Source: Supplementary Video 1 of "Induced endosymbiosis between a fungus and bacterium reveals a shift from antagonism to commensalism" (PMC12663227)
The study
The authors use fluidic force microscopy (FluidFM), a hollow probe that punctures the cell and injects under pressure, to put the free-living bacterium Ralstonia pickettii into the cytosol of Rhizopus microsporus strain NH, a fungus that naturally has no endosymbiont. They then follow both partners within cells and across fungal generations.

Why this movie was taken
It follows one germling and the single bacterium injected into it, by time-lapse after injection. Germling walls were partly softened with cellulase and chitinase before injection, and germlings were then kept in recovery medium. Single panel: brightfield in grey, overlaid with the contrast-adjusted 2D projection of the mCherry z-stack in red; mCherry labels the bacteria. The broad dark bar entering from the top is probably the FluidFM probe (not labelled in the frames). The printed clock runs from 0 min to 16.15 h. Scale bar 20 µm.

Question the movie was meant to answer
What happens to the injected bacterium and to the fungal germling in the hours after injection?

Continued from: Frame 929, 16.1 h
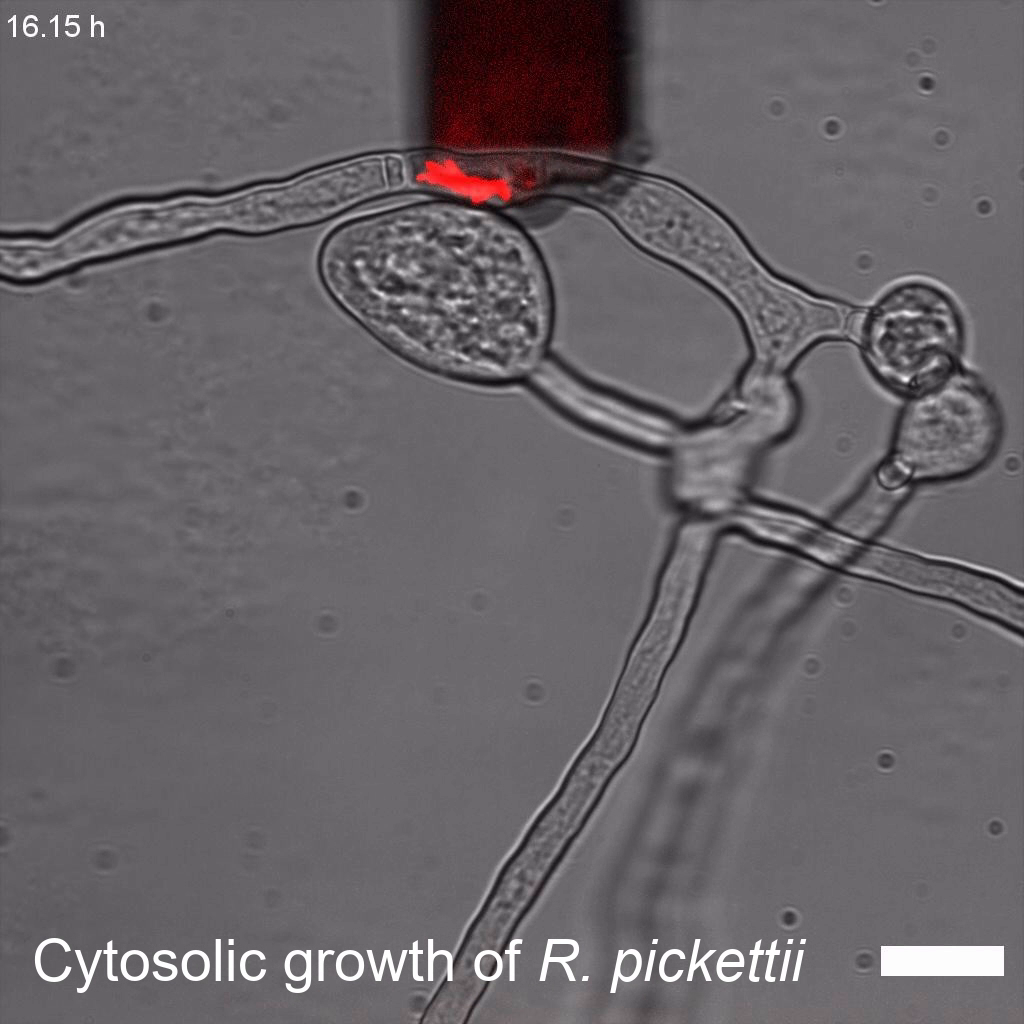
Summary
Times follow the printed clock. The germling is a walled, turgid hypha that survives injury by partitioning itself and then regrowing, even from the injected part. At 0 min it holds one mCherry-labelled bacterium beside the probe tip and keeps its shape. For about 1.5 h its tips pause while its contents reorganise. A probable cross-wall beside the spore is faint at about 50 min and spans the neck by 56–62 min. A second, on the far side of the puncture, is sharp by 1.90 h. A third grows inward at the junction end of the neck from about 84 min and crosses it by 2.40 h. The far tip extends again by about 2.15 h, the old branch has three new hyphae by 3.15 h, and the spore body has its own tube by 5.15 h. No wall is visible between the puncture and the old branch, so those three hyphae probably belong to the injected segment.

The bacterium drifts as a single rod about 2 µm long, lengthens by about 5 h, has two lobes by 7.9 h, forms a growing clump from 9.90 h, and makes a mass about 15 µm long by 16.15 h. Meanwhile one branch tip swells hugely, the compartment between the two neck walls becomes a sphere, and the far septum doubles from 13.65 h.

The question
The movie answers well for this one germling. The germling survives, septates and regrows (56–62 min, 1.90 h, 3.15 h, 5.15 h). The bacterium is not destroyed: it persists for hours and then very probably multiplies beside the puncture (one focus at 5.90 h, large mass at 16.15 h). No labelled bacteria are visible in the new hyphae, although part of these lies out of focus or view.

Several points remain open. The probe stays attached and holds more bacteria, and labelled objects appear in the medium in single frames at 5.15 and 10.90 h, so later release is unlikely as the source of the clump but not excluded. Projection cannot separate cytosol from vacuole or give cell counts. Resealing without the probe, long-term benefit or harm, and transmission are not tested.

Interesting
1. Bacterial growth speeds up gradually. The projected area doubles about every three hours from 4 to 10 h, then about every two hours until 13.90 h. It may be adapting to cytosolic nutrients or recovering from injection. The acceleration is fairly clear, although area is an imperfect proxy for cell number and early contrast changes add uncertainty; its cause is unknown. Single-cell imaging of a division reporter, with bacteria pre-grown in fungal extract, would test this.

2. The first septa form around a single bacterium, before any crowding. Injected E. coli is walled off where it becomes dense (PMC11560845), and Rhizopus traps some Mycetohabitans mutants behind septa (PMC10746252), so septa can also answer bacteria. Here injury is the likelier first cause, as the caption says. The later doubling of the far septum, as bacteria multiply, could be a response to them or to unequal pressure; this is a guess. Mock injections, chitin staining and cytosolic dye transfer would separate these.

3. Bacteria stop short of the far septum, yet also stay out of the old branch, where no wall is seen. Poor dispersal, not only walls, may therefore limit colonisation. Imaging dye flow between puncture and branch would test it.

4. One blocked branch tip swells to about 38 by 28 µm, and a separate spherical compartment, about 15 µm across, forms in the spore neck. The first may reflect continued wall expansion after blocked growth, the second a chlamydospore-like resistant cell. The shapes are clear, these identities uncertain. Mock injections, artificial obstacles, wall staining and germination after stress would help separate the causes.

